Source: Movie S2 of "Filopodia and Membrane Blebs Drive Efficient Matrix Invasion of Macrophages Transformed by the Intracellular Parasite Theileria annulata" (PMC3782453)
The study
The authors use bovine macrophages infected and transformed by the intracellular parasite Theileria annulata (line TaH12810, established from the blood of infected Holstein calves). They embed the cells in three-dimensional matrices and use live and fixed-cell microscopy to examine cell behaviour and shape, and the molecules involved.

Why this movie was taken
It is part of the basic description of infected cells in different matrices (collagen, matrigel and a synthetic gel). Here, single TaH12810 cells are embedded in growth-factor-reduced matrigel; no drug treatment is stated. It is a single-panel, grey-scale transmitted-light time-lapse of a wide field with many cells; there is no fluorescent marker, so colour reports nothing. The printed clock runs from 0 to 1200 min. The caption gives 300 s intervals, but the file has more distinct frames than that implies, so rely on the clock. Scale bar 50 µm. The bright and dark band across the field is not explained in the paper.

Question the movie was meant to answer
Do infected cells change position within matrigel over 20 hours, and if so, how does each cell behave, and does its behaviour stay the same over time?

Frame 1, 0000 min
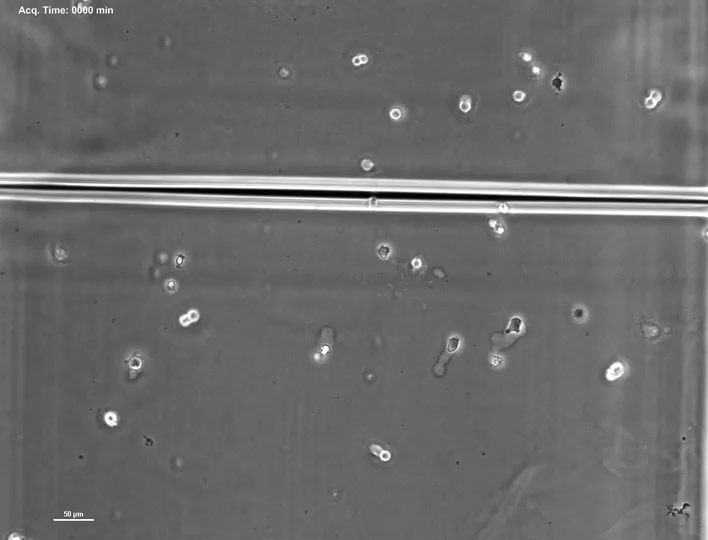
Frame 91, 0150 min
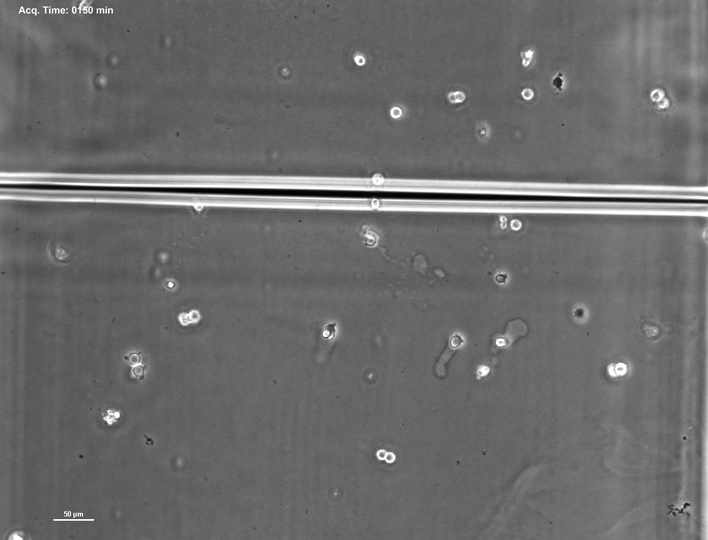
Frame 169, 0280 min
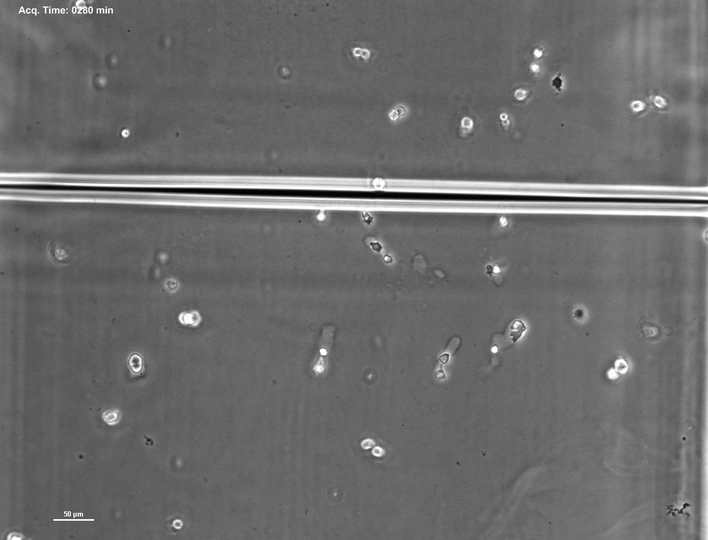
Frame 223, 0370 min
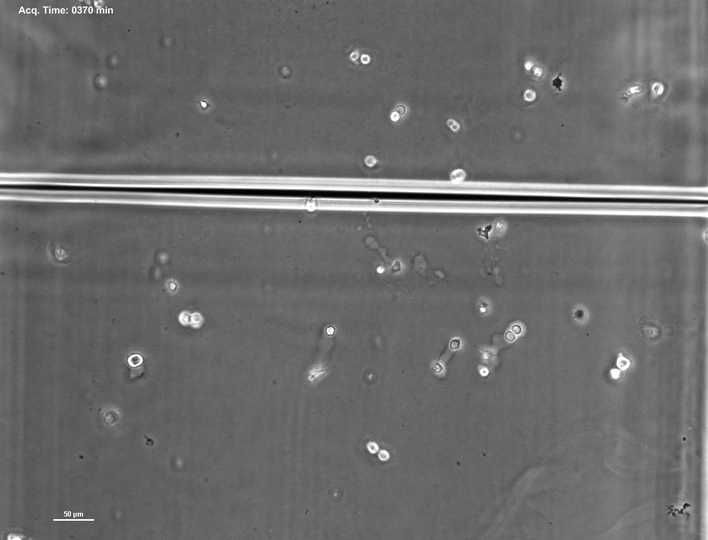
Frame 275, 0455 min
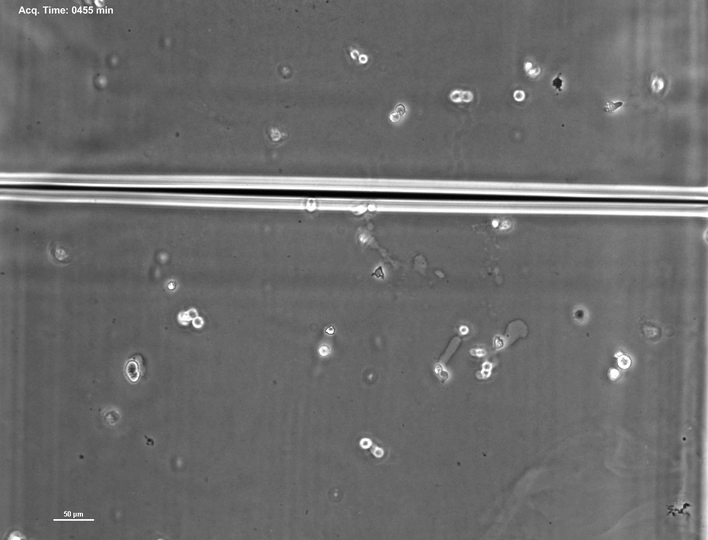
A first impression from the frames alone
A non-migrating doublet keeps reorienting in place and may be rotating as a unit. Seen: this pair never leaves its site, yet it alternates between two side-by-side bodies and one compact, overlapping outline (single-looking near 205, 270, 305, 480 and 510 min; double in between), and its long axis changes direction. After becoming four it goes from an open chain to a compact cluster (1165 min) and back to a chain (1180 min). Established: epithelial doublets and small acini in laminin-rich gels can rotate coherently for hours. Inference: the pair may be rotating in three dimensions, turning end-on to the view. If so, 'resting' infected cells are mechanically active but trapped in a closed, rounded pocket, with propulsion turned into rotation. Random jostling in a pocket is the simpler alternative.

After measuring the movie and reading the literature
Trapped cell pair shuttles rather than rotates
One pair of parasite-transformed macrophages that seemed to rest and turn in place is in fact running together from end to end of a closed pocket about 60 µm long, bunching up mostly near its ends, with no sustained rotation; five other pairs in the same field did not do this.

The tests that could settle rotation or its mechanism (z-stacks, labels, faster sampling, cured cells) cannot be run on this file, and the behaviour below was found in only 1 of 6 pairs in the field.

One pair of macrophages was flagged because it alternates between two bodies and a compact outline, as if turning end-on. Rotating doublets exist: breast-cancer pairs on plastic turned about seven times in 900 minutes.

The outline changes are real. Their likely cause is different. Over 180 clock frames the pair's axis keeps returning to one direction (resultant 0.87), and steps average 0.2±1.4°, 77 of 154 positive. Synthetic pairs turning in plane or at moderate tilt would be detected; an edge-on tumbling pair would not. Position is therefore decisive. A tumbling pair should keep its centre fixed, but this one ranges over 41 µm on a single line and scarcely moves across it (8.1 against 0.6 px), whatever the threshold. It crosses its pocket 11-13 times at an 8 px criterion, though only 5 times at 10 px. Thirteen of 15 compact outlines lie off-centre (p=0.006), where crowding side by side makes the blob wider. The outer edges move together more than in any of 500 simulated pairs of independent cells. At 250 min the bodies part, joined by a thin bridge, and a faint empty wall appears at the vacated end.

Seen, then: tandem shuttling along one pocket. Inferred: the two are sisters using the paper's tunnelling mode. The paper describes and plots this for single cells, and tracking movie S3 shows it with growing amplitude. Here the occupied stretch went from 56 to 60-61 µm early and then stopped lengthening. From about 735 min the pair keeps towards one end; by 915 min both cells have divided. Whether mitosis causes the pause is untested.

Against a general rule, the other five pairs made no crossings at 8 px; two held an almost fixed axis, and one, in a rounder pocket, changes axis too fast to classify. Brief tumbling or swapping at the ends remains possible.

Nearest known is the source paper itself, which also pictures several cells in one cavity in a fixed image. Sister doublets migrating in microchannels are known. What is left is one live example of two cells shuttling in a shared pocket: a small extension, and a reminder that an apparently resting pair may be moving.

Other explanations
(a) Persistent rotation in the image plane or at moderate tilt: about 0.01. Synthetic pairs at 0 or 60° tilt turning 5-30° per frame give mean steps of 5-30° and resultants of 0.01-0.44; observed 0.2° and 0.87.
(b) Edge-on tumbling as the main cause: about 0.05. For: synthetic 80-90° tilts give a fixed axis and single outlines, so axis angle cannot exclude it, and 2 of 15 compact frames are near the middle. Against: the centre should stay put (0.06 px synthetic, 8 px observed), width should be constant and length periodic. Brief tumbling or swapping at the ends is not excluded.
(c) Independent or random jostling in one pocket: about 0.08. Independent movement is disfavoured by the edge correlations, though that null has no adhesion or exclusion. Random jostling better fits pair B (x360,y58): resultant 0.26, step 7.1±6.8° (s.e.), 22 of 44 positive; it changes axis too fast to classify.
(d) Drift, focus or repeated frames: about 0.01. Debris is stable and one frame per clock value was used.

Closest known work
Nearest: PMC3782453 (opened): same cells and gel, single cells shuttling in lengthening tunnels, and shared cavities in a fixed image. Left as new: one live example of two cells shuttling together in one pocket.
PMC8491951 (opened, passages): MDA-MB-231 doublets on 2D plastic rotate about 7 times in 900 min; the proposed behaviour, not seen here.
PMC7985374 (opened, passages): cohesive MDA-MB-231 sister doublets migrate in microchannels; end-to-end shuttling not described in what I read.
PMC4262208 (opened, passages): amoeboid cells in narrow channels move persistently and can reverse on collision; fixed channels.
PMC3953445 (opened, passages): Theileria motility; no paired shuttling in the passages read.
Searches for rotating acini did not return the primary papers; that lead is memory only.

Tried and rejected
Persistent angular velocity: absent. Axis angle as sole test: rejected, since edge-on synthetic rotation also passes. Edge-on rotation as main cause: rejected on centroid, width and period. Generality: rejected; pairs A, B, C, D and E made 0 crossings at 8 px, and A and D held a nearly fixed axis (steps ±3.6° and ±3.0°). My earlier wording that length stayed near 60 µm throughout was narrowed. First crop missed the pair. S3's track after about 860 min is a tracking loss and is not used.

